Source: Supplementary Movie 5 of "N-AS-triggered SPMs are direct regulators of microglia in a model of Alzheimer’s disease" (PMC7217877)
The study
The authors examine N-AS, a lipid made from acetyl-CoA and sphingosine, and ask what it does to the enzyme COX2, to lipid mediators and to microglial behaviour, in mouse models and in cultured cells exposed to amyloid β (Aβ).

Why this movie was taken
It is one of six conditions (with or without Aβ; untreated, N-AS, or N-AS plus the 5-LOX inhibitor zileuton) in a live-cell phagocytosis assay. SV40-immortalized adult human microglia were given 50 µM Aβ for 24 h, then 2.5 µM N-AS for 2 h; this condition has no zileuton. FITC beads (green) pre-coated with serum were then added and imaging began immediately on a confocal microscope; the cells are seen in the grey image and carry no stated label. Single panel. The paper states one image every 5 min for 2 h, but the file has 44 frames, so the time per file frame is unsure; no clock is printed. Scale bar 30 µm.

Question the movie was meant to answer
How do Aβ-exposed human microglia given N-AS interact with the beads over time, and do they take any up?

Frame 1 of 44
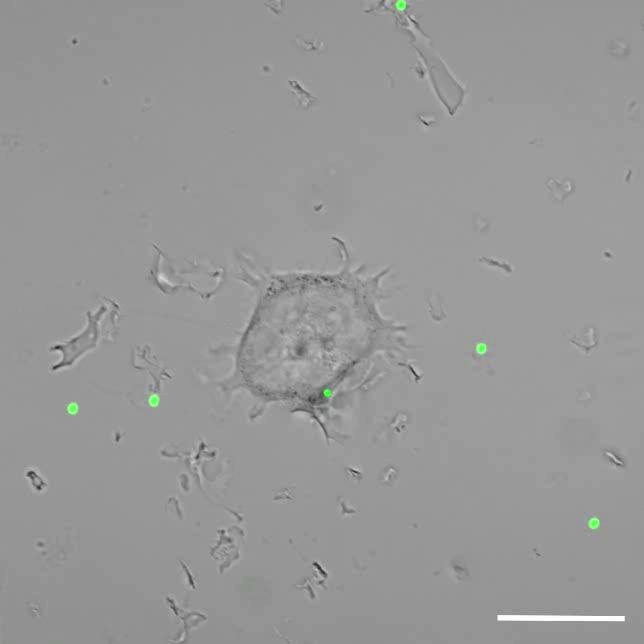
Microglia are the brain's resident phagocytes: surface receptors bind a target, actin pushes membrane around it, and the closed phagosome moves inward to fuse with lysosomes. Here the serum coat on the FITC beads probably supplies ligands, such as complement fragments and immunoglobulin, so the beads test the general uptake machinery rather than Aβ recognition itself. Prolonged Aβ exposure can blunt microglial clearance in other studies. The experiment asks how such a cell handles beads after N-AS, a lipid thought to act through COX2 to shift mediator production toward pro-resolving lipids; with no zileuton here, 5-LOX is left uninhibited.

One microglial cell, about 30 µm across, is well spread, with a granular cytoplasm and short, spiky protrusions and retraction fibres around much of its edge, so it is adherent and able to probe its surroundings. One bead already lies at its lower margin, beside a dark, thickened ruffle or fold. That suggests early contact, but a single projected view cannot separate binding from engulfment. The other five beads lie away from the cell, some beside flat fragments that are probably Aβ aggregates or cell remnants. Uptake is therefore still unproven; inward movement together with the cell would support it.

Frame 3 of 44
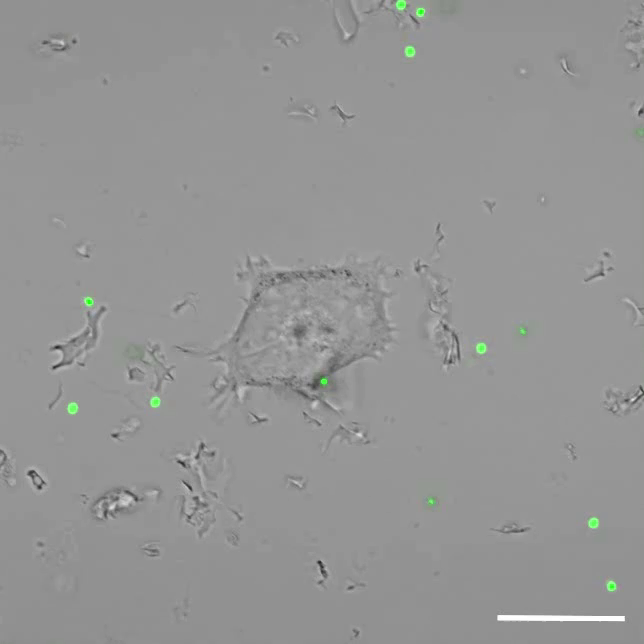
The microglial cell is remodelling its shape, and the bead at its lower margin moves with it, which makes firm attachment more likely. That margin retracts by roughly 3 µm and the bead shifts by a similar distance, almost all in the second half of the interval, while several beads on the substrate stay put. The central dark spots, perhaps nucleoli or vacuoles, shift the same way and slightly farther, so the bead has come no closer to the cell centre. Actomyosin pulling on the edge could carry either a bound bead or one in a phagosome, so engulfment remains unproven.

The short tail beneath the bead has largely retracted, while spiky processes lengthen on the opposite lower side. This is probably actin-driven probing or changing adhesion; no process reaches another bead. New beads, some out of focus, suggest delivery by settling. Many fragments also change position between frames, so much of the material I described as flat is probably loose and drifting.

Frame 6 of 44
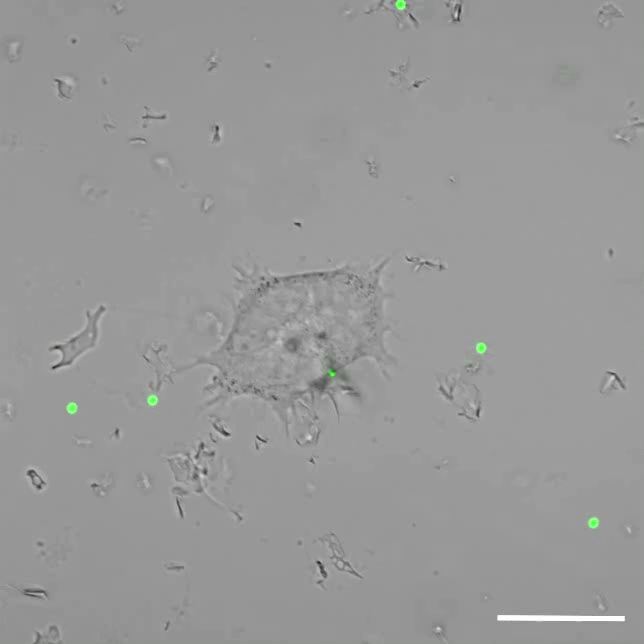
The microglial cell is now drawing its bead inward relative to the cell body, the first evidence here that favours uptake over simple edge binding. The bead moves about 2–3 µm inward while the dark central bodies shift the opposite way, narrowing the gap between bead and bodies by roughly 2–3 µm. Meanwhile the lower margin pushes out new spiky processes, so cell membrane now extends past the bead. The dark, thickened fold around it persists, consistent with a phagocytic cup or ruffle. Actin protrusion plus myosin pulling could explain both movements, but a bead carried inward on the upper surface would look the same, so closure of a phagosome is unproven.

On the side facing other beads, a long process retracts, then regrows and reaches a fragment lying beside a settled bead, stopping short of the bead itself. Several other beads have disappeared from the field without touching the cell, so many are still drifting rather than settled, as I suggested earlier.

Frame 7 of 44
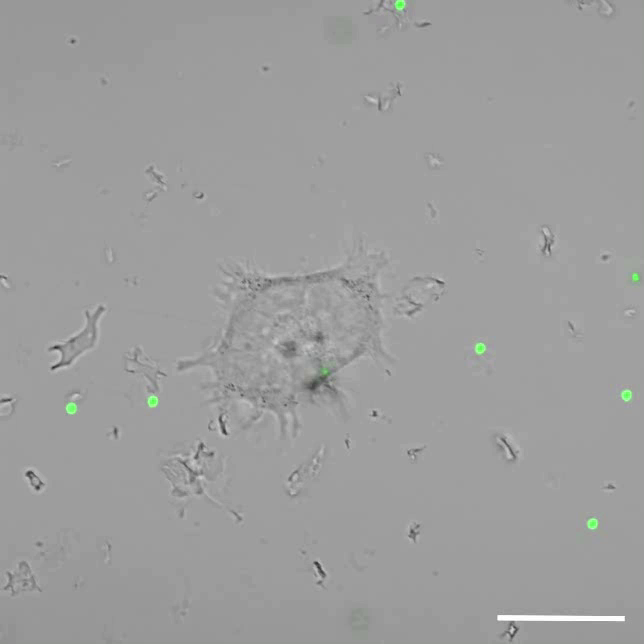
The microglial cell draws its bead slightly farther inward. The bead shifts about 1.5 µm toward the dark central bodies, and its gap to them closes by roughly 1–1.5 µm, so most of this step is movement relative to the cell interior rather than the whole cell carrying its cargo. The gain is only one step, and the bead still moves back and forth by similar amounts, so engulfment is not secured. The bead now lies just inside a taut, straight margin, with the dark fold still on its outer side. That fits actomyosin tension pulling the edge in around a bead that is bound or partly wrapped. The bead also dims to about half its signal while the settled beads stay bright. A change in height is the likeliest cause, since the nearby fold and processes are blurred too; FITC quenching in an acidifying phagosome is possible but untested here.

Elsewhere the cell spreads at both upper corners, and the long side process draws back and thickens into a blunt end without reaching the bead beyond it. The fragment it had met swings a little away from it, so that contact is not held.

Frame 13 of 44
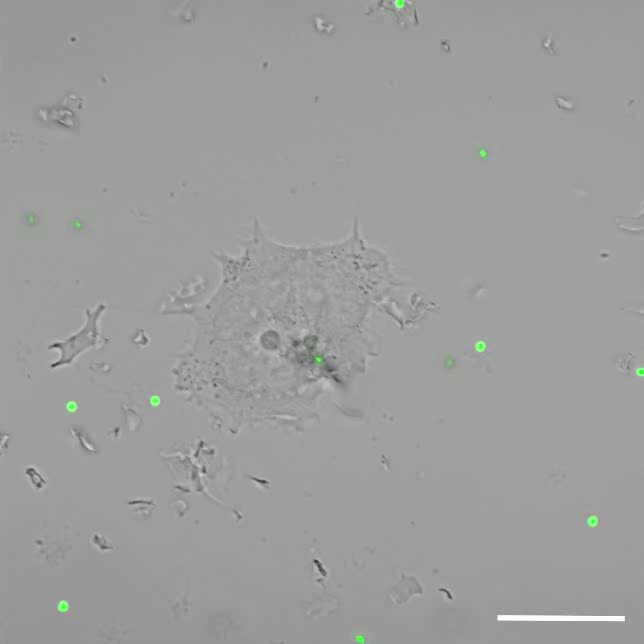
The microglial cell now surrounds its bead in outline, though more by spreading past it than by drawing it in. The bead first closes from about 8–9 µm to 2–3 µm from the nearest small dark perinuclear body by frame 11, but stays 9–10 µm from the larger one, so the dark bodies' own movements account for part of that approach. From frame 10 the taut margin beside it relaxes and spreads outward, leaving the bead several micrometres inside the cell outline. Actin-driven spreading, with weaker edge tension, could explain the broader cell. The dark fold persists as a streak outside the bead, which drifts back by about 2 µm, returning to about 12 µm from the larger body, as in the first frame. Uptake is still plausible, but phagosome closure or riding on top remains unresolved.

The bead's brightness falls almost to nothing in frames 9–11, then recovers, so changing height fits better than progressive acid quenching. The dark bodies shift apart and multiply, and the larger one gains a rim, so they look more like vacuoles than nucleoli. Two faint beads reach the lower margins but are gone by the next frame, so the cell does not retain them.

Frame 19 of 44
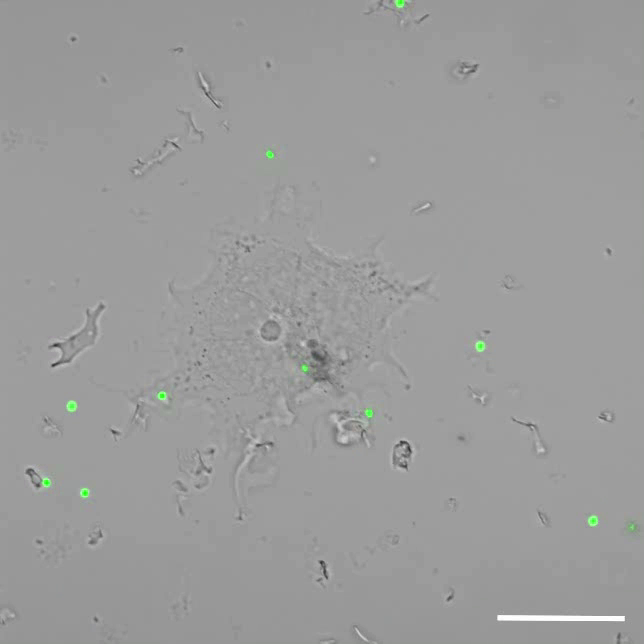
The microglial cell keeps its first bead deep inside its outline and its spreading margin now meets a second. The first bead moves about 4 µm around the dark perinuclear cluster, passing to the cluster's inner side, yet gets no closer to the large round body about 12 µm away. The fold outside it shortens and merges into the cluster, as expected if cup membrane is being retrieved, though a fold relaxing as the cell flattens would look the same. The bead almost fades, then brightens again, which again suggests changing height; phagosome closure is still not shown.

The second bead stays still while the lower side margin spreads toward it. On contact, in the last frame, it shifts about 2 µm toward the cell. Receptor binding with actin-driven pulling could do this, but a fragment arrives beside the bead in the same frame and may have pushed it, so one step cannot show capture. Several other beads cross or touch the cell and vanish, so contact alone does not secure them. A tailed fragment also swings to the lower margin around its apparently anchored tip and stays there, probably tugged by the cell or by another loose fragment.

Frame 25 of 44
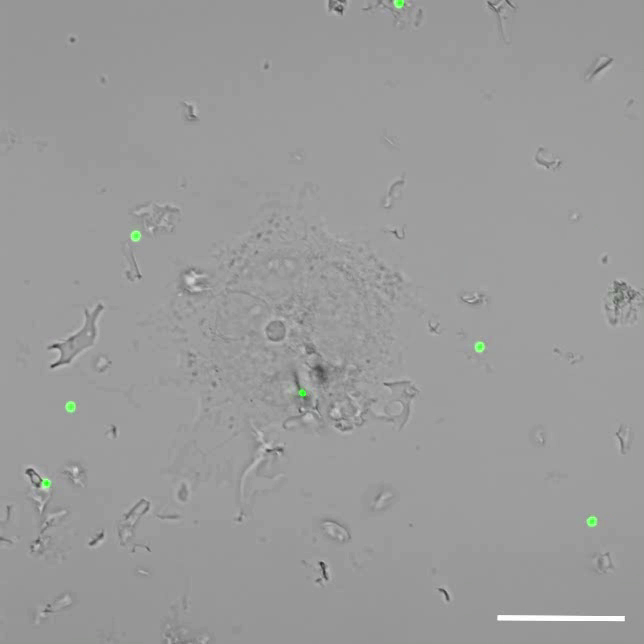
The microglial cell still holds its first bead, but the bead has stopped moving inward and now travels toward the lower margin. It moves about 6 µm over the interval, widening its distance from the large round body from about 12 to 16 µm, while that body shifts by only about 1 µm. In J774 macrophages small phagosomes move both inward and outward, whereas large ones run persistently toward the nucleus (PMC5719076), but a bead on the surface or in a membrane fold could be carried outward too. A dark streak sharpening beside it from frame 22 fits a fold, so closure remains unproven.

The second bead shifts back and forth with the nearby margin, then is gone by frame 22, so that contact did not become capture. Other beads reaching the margin also leave. A new bead settles just beyond the upper side in frame 21 and stays there untouched, while a rough clump of debris lodges against the lower margin.

Meanwhile the cell loses its long corner spikes and becomes rounder, with a faint lamella at the lower side, probably broader adhesion. An oval outline holding two pale spots in the upper cell looks more like a nucleus, so the dark bodies are probably vacuoles or folds rather than nucleoli.

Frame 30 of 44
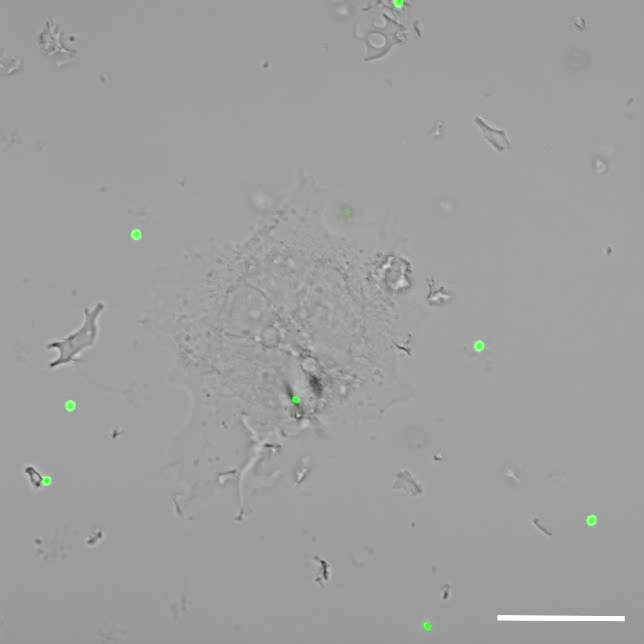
The microglial cell keeps its first bead, but the outward travel has stalled. The bead shifts only about 2.5 µm and the large round body moves about 2 µm the same way, leaving them roughly 16 µm apart, so both are probably being carried by the same contraction or cytoplasmic flow. The dark streak stays beside the bead, which remains bright, so closure is still unproven and there is no sign of progressive acid quenching.

The round body pales to a faint ring, while a small dark body near it becomes a pale, rounded one in the last frame. Both look like vacuoles, although a change in height could alter their contrast. The pale loop below the bead also shortens, perhaps through membrane retrieval.

The lower lamella persists. A rough clump creeps along the lower margin, then moves quickly up the side of the cell, probably rolling or drifting while weakly held. Another bead reaches the opposite margin and faint ones pass over the cell, but none is retained.

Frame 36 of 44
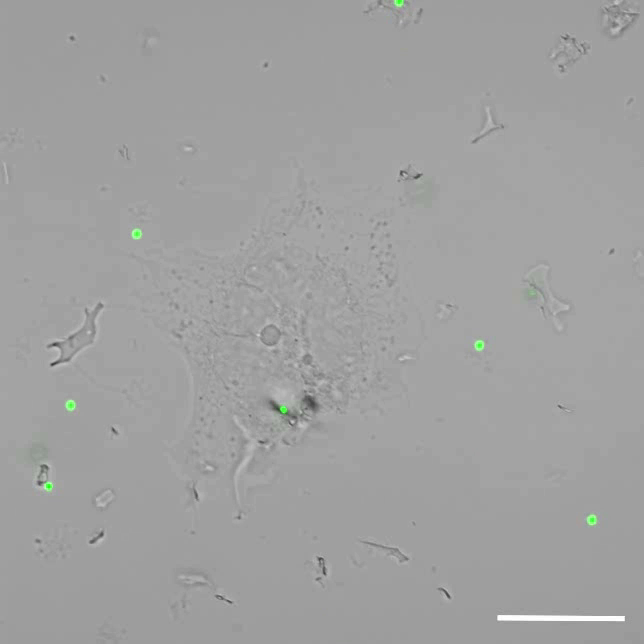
The microglial cell keeps its first bead and moves it slowly outward again, now with the structures around it. The bead travels about 4 µm toward the lower margin while the large round body barely moves, widening their separation from about 16 to 18 µm. The dark streak swings with the bead, and the neighbouring dark body moves a similar distance, so a membrane fold or local cytoplasmic flow probably carries them together. Directed transport of a single phagosome is less likely, and closure remains unproven. The bead stays bright, again without progressive quenching.

The cell also redistributes its contents. The short concave arc along one side lengthens from roughly 15 to 25 µm while staying nearly in place, as granules fill the lower lobe behind it and scatter into the thin upper corner opposite. An arc under actomyosin tension between two spreading corners would fit an edge that lengthens without retracting.

The round body darkens again, and the smaller one switches between dark and pale, so focus or height is likelier than vacuole maturation to explain these changes. The clump drifts off, and another bead reaching the margin is lost. The bead settled beyond the upper side is still untouched.

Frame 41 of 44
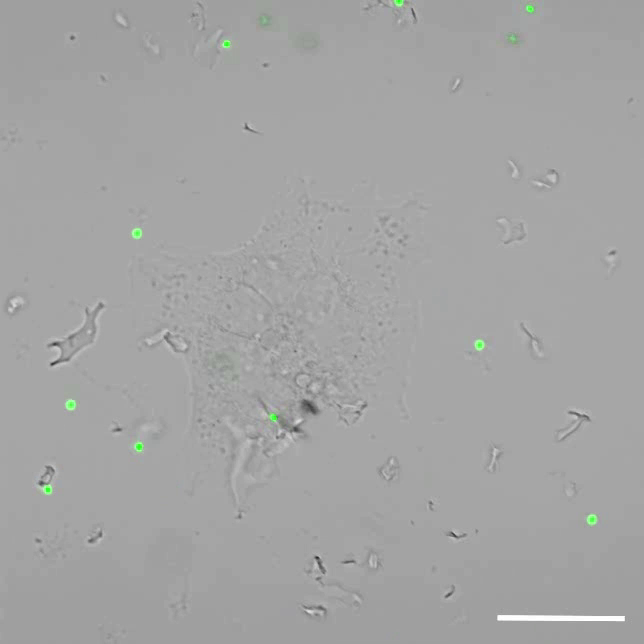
The microglial cell still holds its first bead, but now moves it apart from its neighbours. The bead barely advances until frame 39, then shifts about 3 µm sideways along the lower part of the cell while the dark body beside it stays put, so their gap widens from about 6 to 9 µm. The streak lengthens and tilts with the bead lying along it. That weakens my idea of a shared cytoplasmic flow and favours a membrane fold under changing tension, though transport of a closed phagosome could also separate them. The bead stays bright, and closure is still unproven.

The pale tail keeps its anchored tip while thin membrane spreads beside it, and granules gather farther into the upper corner, so the cell remains active and spread. A bead reaches the concave margin with a fragment in frame 40, but it is not held there in frame 41; a blurred one over the cell is probably drifting above it. Uptake capacity therefore still rests on one bead.

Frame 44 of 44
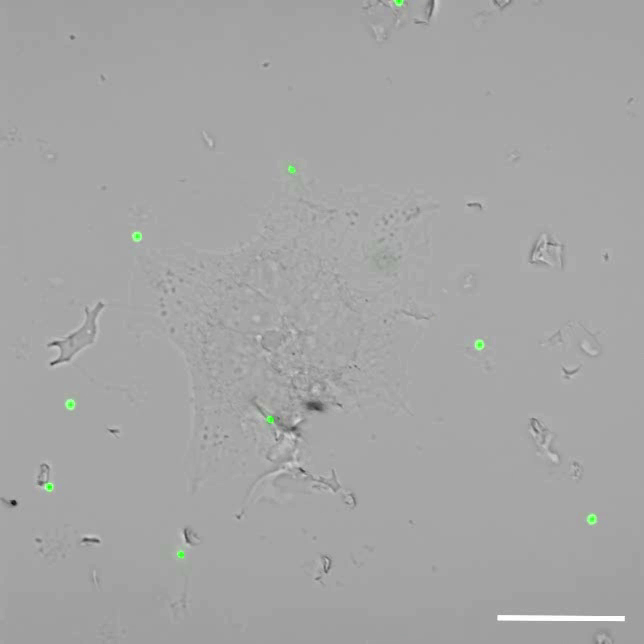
The microglial cell ends the movie with one bead retained. The bead shifts only about 1 µm, but the dark body moves slightly the other way, so their gap widens from about 9 to 11 µm. The bead stays on its streak, which still fits a membrane fold under tension better than shared cytoplasmic flow. It remains as bright as in the first frame, and phagosome closure is never shown.

The pale tail reshapes most: its tip stays anchored while its cell end swings away from the lower lobe, bending it into an arc over thin membrane. Its flexibility suggests a sheet tethered to the cell and pulled by it, probably through actomyosin. A fragment bearing a bead meets this sheet in frame 43; fragments remain on it in frame 44, but the bead is gone. A bead beside the opposite margin is also lost, and one at the upper edge arrives too late to judge. The bead that settled beyond the upper corner in frame 21 now lies only a few micrometres from the spreading margin and shifts slightly toward it in the last frame while other settled beads do not, which might be first contact.

This cell therefore shows stable association and possible uptake of one bead; N-AS's contribution needs the other conditions.

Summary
Microglia take up particles when surface receptors bind a coated target, actin pushes membrane around it, and the closed phagosome moves inward. File timing is uncertain: the 44 frames include one repeat (frame 14 copies 13), and span about 2 h if they fill the stated recording, or about 3.5 h at 5 min each.

The cell starts compact, about 33 µm wide, with one bead already at its lower margin beside a dark fold (frame 1). It holds this bead while its edge retracts and pulls (frames 3–7; first ~10–30 min). By frames 11–19 (~30–90 min) the bead lies near the perinuclear bodies as the margin spreads past it. Meanwhile the cell flattens to roughly 55–60 µm across, probably through actin-driven spreading and new adhesion. From frame 20 the bead travels back toward the lower cell, alongside a dark streak, and remains associated to the end. A second bead is touched briefly (frames 19–21) but is gone by frame 22, and other contacts are transient. A bead that settles beyond the upper margin in frame 21 stays unclaimed; it shifts slightly toward the margin only in the last frame.

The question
This movie answers partly. The Aβ-exposed, N-AS-treated microglial cell meets many beads but durably keeps one, from frame 1 to frame 44. Uptake of that bead is possible but not shown. Its inward movement relative to the cell is small, mostly in frames 3–7: its distance from the large round body falls from about 13 to 9–10 µm by frame 11, is back to 12 µm by frame 13, and reaches about 19 µm at the end. Its apparent entry is therefore largely the margin spreading around it, and its later outward path and persistent fold also fit a bead riding on or under the cell. Phagosome closure is never shown. The second bead's loss shows that contact does not ensure capture. In the companion movies, the Aβ cell without N-AS ends with no bead visibly held, while the Aβ cell given N-AS plus zileuton also keeps a bead; with one cell per movie, this cannot show whether N-AS changed uptake.

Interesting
1. The cell nearly doubles its width, mostly by frame 19, without gaining more beads. The cell given N-AS plus zileuton also spreads, from a rounded start, while the Aβ cell without N-AS rounds up. N-AS might promote spreading without needing 5-LOX products, but these are single cells with different starting shapes, and serum or recovery from handling could explain it. Cell area could be compared across many cells in all six conditions and without beads, with actin labelled.

2. The bead dims and recovers but shows no lasting fall in brightness: it ends as bright as it began. FITC is quenched by acid, so the bead may be outside the cell or in a poorly acidified phagosome. Confidence is low because height also changes brightness. Trypan blue quenching or antibody labelling of external beads, z-stacks, and a pH-insensitive second dye with a LAMP1 marker would separate these.

3. A smooth round body about 5 µm across stays nearly stationary while the bead moves away from it. It could be a macropinosome or swollen endolysosome. That it is a vacuole is moderately likely. A larger smooth round body appears in the Aβ cell without N-AS, and big vacuole-like bodies fill the N-AS cell without Aβ, so neither treatment alone need explain it. Fluorescent dextran and LysoTracker, with labelled Aβ and an untreated control, would test this.

